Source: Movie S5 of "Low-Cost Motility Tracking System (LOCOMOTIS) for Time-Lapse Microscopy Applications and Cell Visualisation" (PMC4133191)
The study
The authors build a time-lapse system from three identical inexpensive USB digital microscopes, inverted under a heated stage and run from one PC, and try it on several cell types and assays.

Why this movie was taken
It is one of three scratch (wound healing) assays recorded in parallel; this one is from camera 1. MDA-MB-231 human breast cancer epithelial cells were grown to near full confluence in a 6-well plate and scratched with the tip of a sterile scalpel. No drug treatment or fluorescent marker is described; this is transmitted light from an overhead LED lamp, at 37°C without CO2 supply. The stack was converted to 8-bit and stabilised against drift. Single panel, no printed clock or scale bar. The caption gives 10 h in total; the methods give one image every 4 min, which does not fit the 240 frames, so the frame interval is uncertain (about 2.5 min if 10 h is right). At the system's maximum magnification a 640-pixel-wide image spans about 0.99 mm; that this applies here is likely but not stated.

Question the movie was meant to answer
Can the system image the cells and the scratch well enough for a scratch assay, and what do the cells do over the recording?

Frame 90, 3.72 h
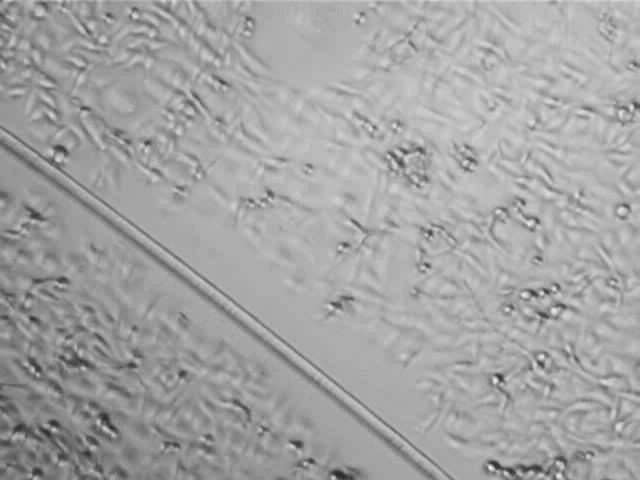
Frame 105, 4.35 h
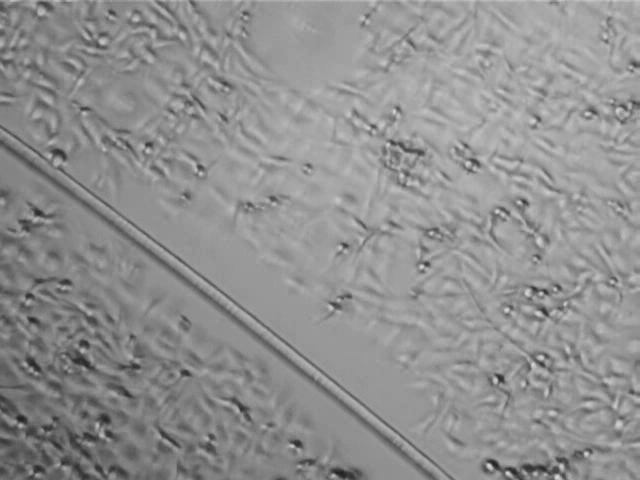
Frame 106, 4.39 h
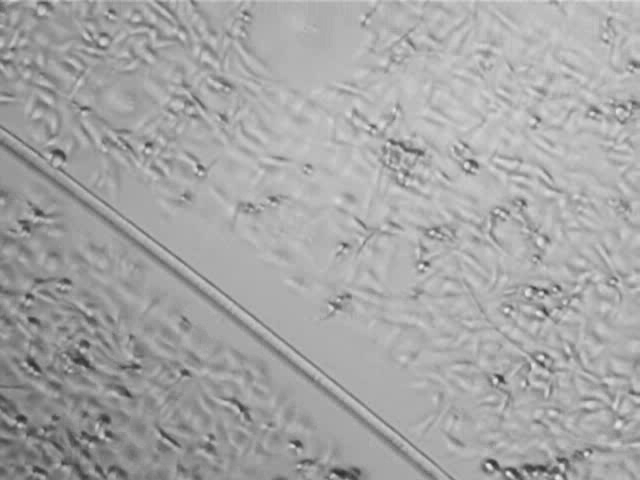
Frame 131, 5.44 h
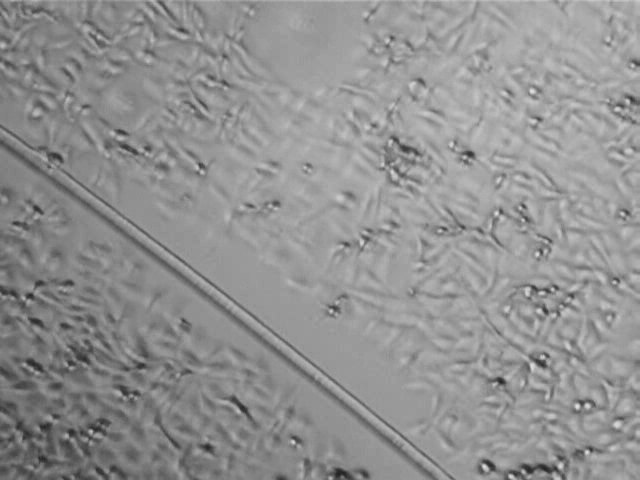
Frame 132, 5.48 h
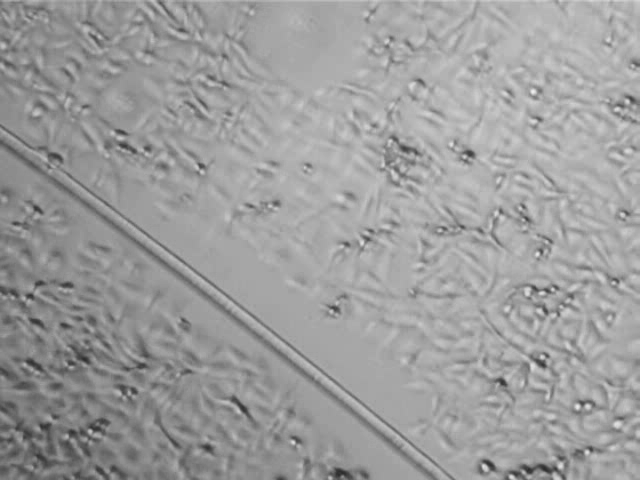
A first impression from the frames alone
A cell that collapsed like a dying cell persists as a compact body for hours, then elongates again. The frames show a large smooth round cell (from about 3.5 h) that collapses into a granular outline at 4.27-4.56 h. From about 4.85 h a small compact refractile body occupies nearly the same position and stays there until about 9.1 h. From 9.25 h it stretches obliquely and keeps changing shape to 10 h. The notes read the collapse as probable death. A dead remnant would more usually swell, fragment or float off than hold its place and later elongate. Inference: the blebbing may have been survivable (failed mitosis or slippage, transient blebbing, possibly recovery from an apoptosis-like state), followed by re-adhesion. A neighbour crawling under or pulling on a dead remnant is the main alternative, and identity across the granular stage rests on position alone.

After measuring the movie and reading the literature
Collapsed cell stays put, then stretches hours later
One cancer cell rounded up, bubbled and shrank to a small bead, stayed almost in place for nearly four hours and then stretched, but it did not spread as a recovering cell in the same movie did, and whether it was alive cannot be told.

What cannot be tested comes first: the movie has no nuclear, caspase or membrane-integrity signal, and only one cell was followed through the whole sequence (1 of 1). Whether it lived is therefore open.

What is seen is firm. A flat cell near the right image edge rounds at frames 79-82, stays smooth to 97, shows a streaked two-part shape at 100-104, blebs until about 116 and condenses by 124. It is one continuous object, so the first reader's doubt about identity is answered. The compact body matches its own template in 89 of 93 frames, about 3.9 h if the movie lasts 10 h. From frame 217 its bright core turns from nearly round (aspect ratio 1.14) to rod-like (1.78) and stays so. Focus is steady.

The first stage looks like mitotic rounding, but there is no neat doublet as in clear divisions of the same movie. The core shrinks from 40 to 13-15 px; size alone cannot exclude one small daughter, since ordinary daughters measured 21-22 px.

The late stretch was the reader's argument for survival. It is a stretch at constant width and footprint. A rounded S5 cell that truly re-spread went from 5.9 to 17.2 px in length and from 26 to 90 px in core area within 20 frames; the focal cell reached only about 6.5 and 18.5 px in the 23 frames left. So re-spreading is not shown, though it could be starting.

Passive deformation is plausible but also not proved. A right-edge neighbour brightens from frame 217, exactly when the stretch starts. Against a simple pull, the far end moves first, away from that neighbour, the dark process between them predates the stretch, and edge energy rose gradually. I put a lodged remnant at about 50%, survivable blebbing at 35%, ordinary division with a lost daughter at 10% and reversal of apoptosis at 5%.

Three other S5 sites show a granular stage, but none can be followed securely afterwards; S6 and S7 defocus. The source paper does not report single-cell fate (Figs 2, 3, 6, 10). The nearest opened work, PMC6170572, describes recovery after blebbing and shrinkage once an inducer is removed; only an untreated, spontaneous case would be new, and this movie does not establish one. A chromatin label with a caspase reporter and an integrity dye would settle it.

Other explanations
1. Survivable blebbing around abnormal or failed mitotic exit, then partial re-adhesion; about 35%. For: round phase of about 40 min, two-part shape at 100-104, blebbing limited to about 45 min, tail extending away from the neighbour first. Against: core and footprint shrink, and it does not spread like the positive control by frame 240 (23 frames after onset).
2. Ordinary division with one daughter lost from view, the other small and round; about 10%. For: a clear division has cores of 47.5 px before and 22, 21 px after, not far from 40 to 15. Against: clear divisions in S5 give neat doublets (frames 51, 123, 217); no second daughter seen, but the image edge is 15 px away.
3. Recovery after caspase activation (anastasis); about 5%. No marker.
4. A different cell entering near 9.2 h: excluded by inspection. Focus, splice or drift: not supported.

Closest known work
Nearest opened: PMC6170572 (passages), review of anastasis: HeLa and other cells bleb, shrink and even fragment, then regain normal shape once an inducer is washed out. Same: blebbing, shrinkage, later shape change. Differs: induced, marker-verified, full recovery. What would be left as new is only a spontaneous case without drug, which is not established here.
PMC5310529 (passages): ethanol-induced apoptosis and its reversal in mouse liver and HepG2 cells; differs likewise.
PMC3142233 (passages): HeLa cells failing cytokinesis under dynamin inhibitors bleb and die about 420 min later. Same: mitosis followed by blebbing and death. Differs: drug, and a long delay.
PMC3006339 (word search only, no match): slippage versus death in mitotic arrest.
PMC9942801, PMC12877012 (not opened; openings): survival after direct caspase activation; photoreceptor cells recovering from rounding and blebbing.

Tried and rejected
Replacement by another cell (no such entry seen). Focus change or splice (steady sharpness, no duplicates). Whole-footprint segmentation gave noisy aspect ratios because neighbours merged, so bright-core moments were used. The blebbing-activity census picked mostly clusters and bright movers and is not used as a count. Lag-5 similarity did not separate stages. A simple pull by the right neighbour was tested by end positions and is not clearly supported, since the far end moves first. S6 and S7 were tried for repeats but defocus prevents it.

